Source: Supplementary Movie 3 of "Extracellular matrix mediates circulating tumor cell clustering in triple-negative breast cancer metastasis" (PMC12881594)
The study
The authors ask how tumor cells that lack E-cadherin adherens junctions interact with one another when in suspension, as circulating tumor cells are. They test the roles of the extracellular matrix sugar hyaluronan, its cell-surface receptor CD44 and the cytoskeleton.

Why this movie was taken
It is one of a set of live recordings of freshly detached, untreated LM2 cells (a metastatic derivative of the human line MDA-MB-231); this one covers a group of several cells rather than a pair. Cells were detached into a single-cell suspension, placed in a glass-bottom chamber and imaged straight away, without shaking. The single grey channel is anti-CD44 staining, which marks the cell surface, including cellular protrusions. The related figure shows single optical sections. The methods give a 60x oil objective, z-stacks of 25 planes 0.4 µm apart, and one stack every 5 min; no clock or scale bar is visible in the frames. One panel.

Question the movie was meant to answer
How do neighbouring detached tumor cells behave towards each other over time, and what happens at their surfaces where they are close together?

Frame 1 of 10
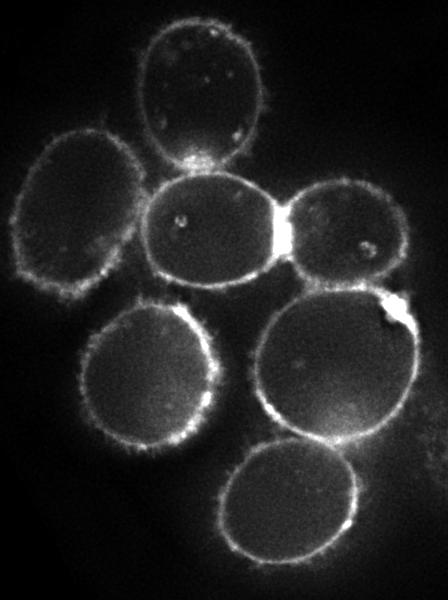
These are seven rounded LM2 cells, freshly detached and lacking E-cadherin junctions, so any hold they have on each other must come from other surface molecules. CD44 is a transmembrane receptor for hyaluronan, a long sugar that can form a coat around cells and could in principle bridge CD44 on neighbours; in other breast cancer cells, direct CD44-to-CD44 binding has also been reported to drive aggregation (PMC10692920). In other cells CD44 links to cortical actin through ERM proteins and concentrates on microvilli. That fits the fine CD44-positive fringe on the free surfaces here, clearest on the two leftmost cells. The movie asks whether such neighbours merely touch or build up contacts.

Six cells already form a touching, branched chain, while the seventh, at the lower left, sits apart. CD44 is very unevenly distributed. The central cell and its right-hand neighbour share a flattened interface at least 3.6 times brighter than free membrane, more than two overlapping membranes should give, so receptor or folded, protrusion-rich membrane has gathered there. The upper cell also carries a dense CD44 cluster where it meets the central cell. The remaining contacts are modest, so touching alone does not ensure enrichment; perhaps they are younger. CD44 can also concentrate without contact in this plane: the separate cell is brighter on the side facing the group, though a sloping membrane there could add to this, and the largest cell carries a dense clump beside its upper contact. Small CD44-positive rings inside some cells are probably endocytic vesicles.

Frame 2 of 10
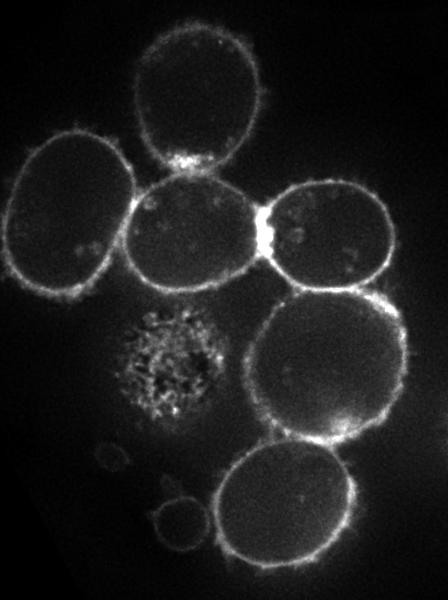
The loose cell is closing in on the group. Relative to the chain it has moved sideways by about a quarter of a cell diameter, into the bay beside the central and largest cells. It is now cut near its top or bottom, so it has also changed height, and any contact it may have made lies outside this section. The grazing view reveals CD44 in a patchy mesh, consistent with ridges and microvilli. Free cells can drift like this, so the approach need not be an active pull.

The chained cells are holding on to each other. The left cell has moved closer to the central cell and meets it along a longer edge. The right-hand and largest cells' boundary looks flatter and sharper, but the right-hand cell's whole outline has sharpened, so the section may simply cut it nearer its middle. The strongest interface stays intensely labelled, though its edge is now scalloped, as if folded membrane or protrusions are packed there. Its persistence argues against a chance overlap. Probably CD44, perhaps through hyaluronan, helps hold the membranes together, but the stain alone cannot show that.

The largest cell's dense clump has become a thinner, elongated patch beside the contact. The receptor may be spreading along the membrane, or the section may cut the clump differently. Faintly labelled small spheres near the lowest cell are probably detached blebs or cell fragments.

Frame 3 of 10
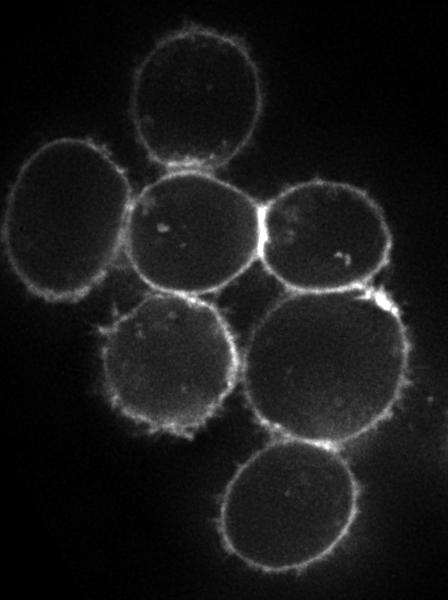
The loose cell has joined the group. It is now cut through its middle, its upper edge lies along the central cell in a CD44-rich contact, and its flank is almost against the largest cell, with fine labelled protrusions in the narrow gap. Its sideways position has hardly changed since the last frame, so this step is mainly a return in height, and contact could have begun outside the earlier plane. Because its middle was already in this plane at the start, it has bobbed or rolled rather than simply settled. Longer protrusions persist on its outer side, so the new contact has not smoothed its whole surface.

The strongest interface has narrowed to little more than half its previous width, a straighter, still intense band, as if folded membrane were being pressed flat. The upper cell's CD44 cluster against the central cell has also thinned, so enrichment is not simply growing with time; receptor may be redistributing, or the section may have shifted.

The largest cell's elongated patch is broad and very bright again, which weakens my earlier suggestion of spreading. Bright internal spots in the central and right-hand cells are probably endocytosed CD44.

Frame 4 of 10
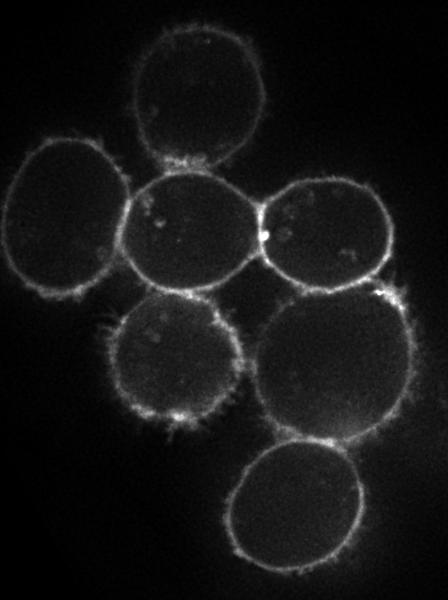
The cells are remodelling contacts they already hold. At the strongest interface, between the central and right-hand cells, the broad CD44-rich band has given way to a thin boundary with one intense, round body bulging to the right-hand cell's side. Excess folded membrane and receptor have probably been gathered into a compact spot, perhaps on the way to endocytosis, though one section cannot show whether it is still joined to the surface. The cells stay pressed together, so a contact can outlast its brightest CD44 accumulation.

The newly joined cell keeps its hold on the central cell, but its flank has drawn back from the largest cell. A short CD44-positive bridge still spans the widened gap, suggesting that interlocking protrusions tether the cells before their surfaces can meet closely. Its free surface remains heavily fringed. Meanwhile the left and central cells fit together along a smoother, tighter edge. The largest cell's patch has loosened and dimmed again, so it fluctuates rather than steadily building.

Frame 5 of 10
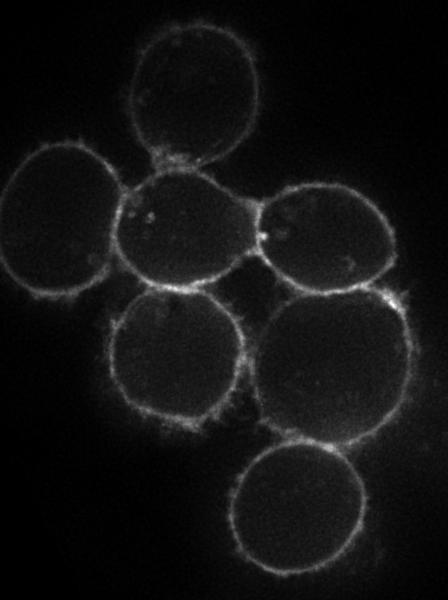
The contact between the central and right-hand cells now appears to be bearing load. Both cells are stretched along the line joining them, and their centres have moved apart. The central cell's flanks taper and turn slightly concave near the interface, while its body has shifted away with the left and upper cells. The right-hand cell has lengthened too and become more pointed at its far end. The shared boundary has not parted. Adhesion there is therefore probably strong enough to deform both cells, although cortical contraction or a shifted section could contribute to the shapes. The CD44-rich round body stays on the right-hand cell's side, still touching the boundary and about as bright relative to free membrane once the general dimming is allowed for. A faint vesicle just inside that cell was already there beside the body, so it is not the body taken in. Internalisation is therefore not shown.

The newly joined cell and the largest cell have come closer again, and short CD44-positive protrusions now meet across a narrower gap. This supports tethering, though whether the protrusions pull or cell drift closes the gap is unclear. The newly joined cell's flank facing the enclosed space is smoother, while protrusions persist lower down. General dimming may be bleaching, so modest intensity losses need not mean receptor loss.

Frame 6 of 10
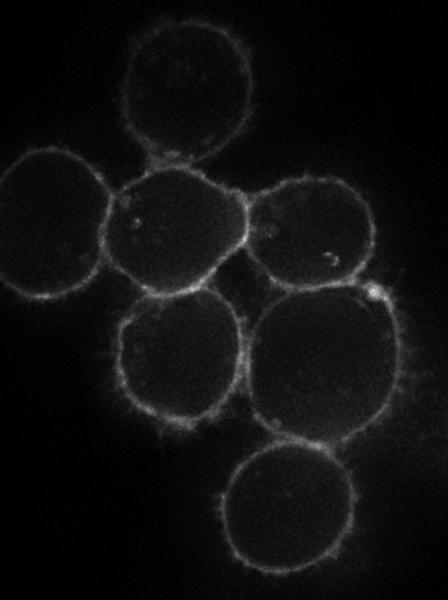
The newly joined cell is moving into the group, and a tethered contact is maturing. It has shifted toward the largest cell by about a tenth of its diameter while the other cells move less, and where short protrusions bridged a gap, the two CD44-positive surfaces now run almost parallel along a longer, hazy seam. This supports protrusion-first attachment followed by closer membrane apposition. Fine membrane folds probably still fill the seam, and contraction or passive crowding could help close it.

The right-hand cell has shortened and rounded, and its centre has come closer to the central cell's, so the stretch across their contact has probably eased. The central cell is still as long as before, although its tapered flanks have filled out, with the lower one now nearly straight. The contact has not parted. The CD44-rich round body is no longer distinct, with only faint label at its site; dispersal, internalisation or leaving the section could each explain this. A hooked CD44-positive structure deeper in the right-hand cell is brighter, but it was already faintly present, so it need not be the same material. The largest cell's patch has rounded into a compact knot at the contact's outer edge, continuing its fluctuations.

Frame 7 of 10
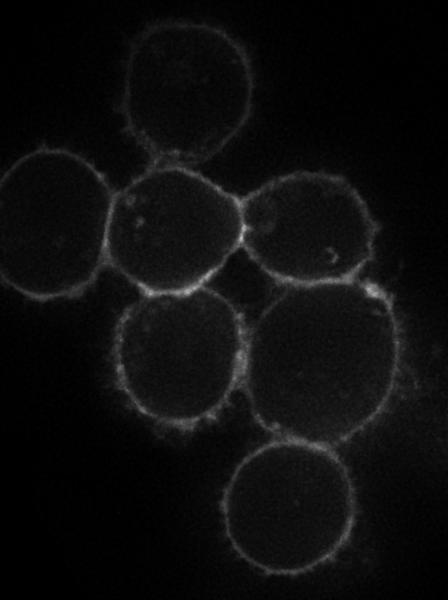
The central and right-hand cells are redistributing shape across a contact that holds. The central cell has shortened and rounded, and its neighbour has been drawn out toward it, tapering at the interface while its far side stays put. The stretch has therefore probably passed from the central cell to the right-hand one, perhaps through cortical tension in the central cell. Their boundary has CD44 concentrated along its lower part and a small bright spur on the right-hand cell's side. The spur sits where the round body was, so either one structure has come back into the section or membrane folds repeatedly at the same site.

The tethered contact is still maturing. The newly joined and largest cells' two hazy CD44-positive edges have largely merged into one thick band with a brighter patch midway. Protrusions and folded membrane are probably packing together there, although receptor recruitment would look similar; the band is not much brighter than two fringed membranes side by side should be. The space enclosed by the four cells remains open, so adhesion has not sealed the group. The right-hand cell's outer edge has become more ruffled, showing that its free surface is still remodelling.

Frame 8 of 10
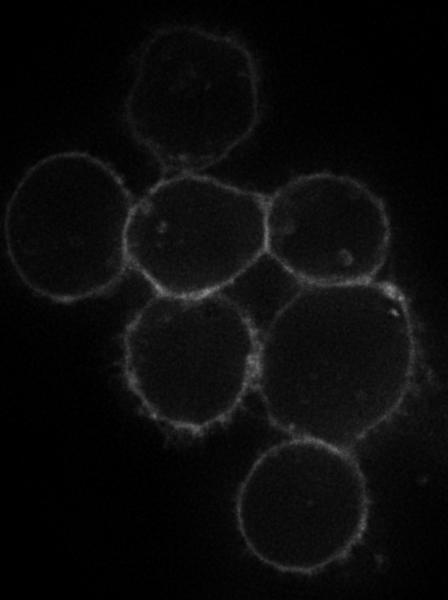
The central and right-hand cells have swapped shapes again. The central cell is drawn out toward its neighbour, with its upper flank concave near the interface, while the right-hand cell has shortened and rounded. Their contact has moved with this change and become longer and straighter. Tension in the two cortices therefore probably fluctuates, so frame 7's transfer of load was temporary rather than a settled handover. The adhesion survives each reversal. The spur has gone and CD44 runs more evenly along the boundary, as if a membrane fold has flattened, although a hazy wedge at the upper end suggests protrusions or sloping membrane there.

The newly joined and largest cells keep their thick, patchy CD44-rich seam without smoothing it further, so this contact is holding rather than visibly maturing. Inside the largest cell, a small CD44 spot is sharper beneath its surface knot, while the right-hand cell's hook now looks like a ring. Both may be endocytic compartments, but a shifted section could also reveal them.

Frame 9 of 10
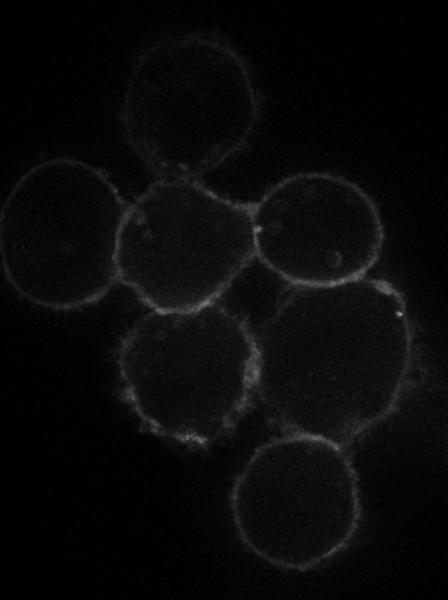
The group is shearing across contacts that hold. The upper, left, central and newly joined cells have shifted together, away from the upper cell's side, by about a tenth of a cell diameter, while the right-hand, largest and lowest cells have barely moved. Four cells moving as a block suggests that they are mechanically coupled, though what moved them, fluid flow or the cells' own contraction, is not shown. The central cell is still stretched toward its right-hand neighbour, so the pull has not reversed this time. Its upper flank is more concave, probably because the anchored contact stayed back while the cell body was carried along. The neighbour stays fairly round. A compact CD44-rich spot has appeared on its side of the boundary, at the same site as the earlier round body and spur. It may be one structure passing in and out of the section, or membrane gathering repeatedly there; whether it is budding inward is unclear.

The newly joined cell has slid along the largest cell without letting go, and their seam is broader and more diffuse. Sliding may have splayed the protrusions between them, although edges have blurred in several of the shifted cells, so a changed section could contribute. Its free surface remains ragged, and the enclosed space stays open.

The right-hand cell's ring persists, supporting a vesicle. The largest cell's small spot now lies close to its membrane, which weakens my endocytic reading of it.

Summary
Without E-cadherin junctions, these LM2 cells still formed and kept contacts, probably through other surface molecules and protrusions. Times assume one movie frame per 5-min stack. At 0 min (frame 1), six cells formed a branched chain and one sat apart, with the densest CD44 contact between the central and right-hand cells. By 5 min (frame 2), the loose cell had moved sideways beside the chain, at another height; by 10 min (frame 3), it was back in plane and met the central cell. At 15–20 min (frames 4–5), short CD44-positive protrusions spanned its gap with the largest cell, and by 25–30 min (frames 6–7) the gap had become a thick CD44-positive seam, still present at the end. The strongest interface thinned to about a third of its width by frame 4, with a bright spot coming and going at one site, yet held while the two cells changed shape from 20 to 40 min. At 40 min (frame 9), the upper, left, central and newly joined cells shifted as a block against the others, partly returning in frame 10. No contact fully detached, and the enclosed space stayed open. The whole field dims steadily to about a quarter, probably by bleaching, so CD44 amounts can only be compared within a frame.

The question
The movie answers this partly. Neighbouring cells stay together, gain contacts, deform against each other and move in blocks: the loose cell joins by frame 3, and the central–right contact survives shape changes and shear in frames 5–9. At close surfaces, CD44-positive protrusions first bridge the gap (frames 3–5), then the membranes meet along a seam (frames 6–7); a companion recording of a pair shows a similar order. CD44 enrichment is uneven and changeable, very strong at central–right and strong at upper–central in frame 1 but modest elsewhere, and both strong sites weaken. This movie does not show whether CD44 or hyaluronan causes adhesion, because hyaluronan and actin are unlabelled and nothing is perturbed. In the companion recording mixing control and CD44-knockout cells, a CD44-positive cell joins a CD44-positive cluster while neighbouring CD44-negative cells do not visibly become incorporated, which supports a role for CD44 from few cells. Single sections cannot separate receptor recruitment from folded membrane.

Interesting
1. The central–right contact outlasts its brightest CD44. Its label falls from at least 3.6 times free membrane (frame 1, clipped) to about twice (frame 5), roughly what two membranes side by side should give. CD44 may help establish contacts that need less of it later, or folded membrane may flatten out. The relative loss is clear, its meaning uncertain; antibody crosslinking or section shifts could contribute. Compare tagged CD44 with a membrane dye in full stacks, and remove hyaluronan early or late.

2. The central and right-hand cells stretch together (frame 5), then alternately stretch and round (frames 6–8), and four cells shift as a block in frame 9. Forces may be carried across these contacts, from fluctuating cortical tension or from outside. I am fairly sure of the movements, less so of tension, because rotation or fluid flow could mimic it. Image cell volumes with a myosin reporter, with and without blebbistatin, and with beads to report flow.

3. The loose cell already has more CD44 on its group-facing side (frame 1), before visible contact. Pre-existing polarity might favour attachment there, or contact outside the plane or a sloping membrane might explain it. Confidence is low, from one cell. Track isolated cells in 3D and test whether CD44-rich sides attach first more often than chance.

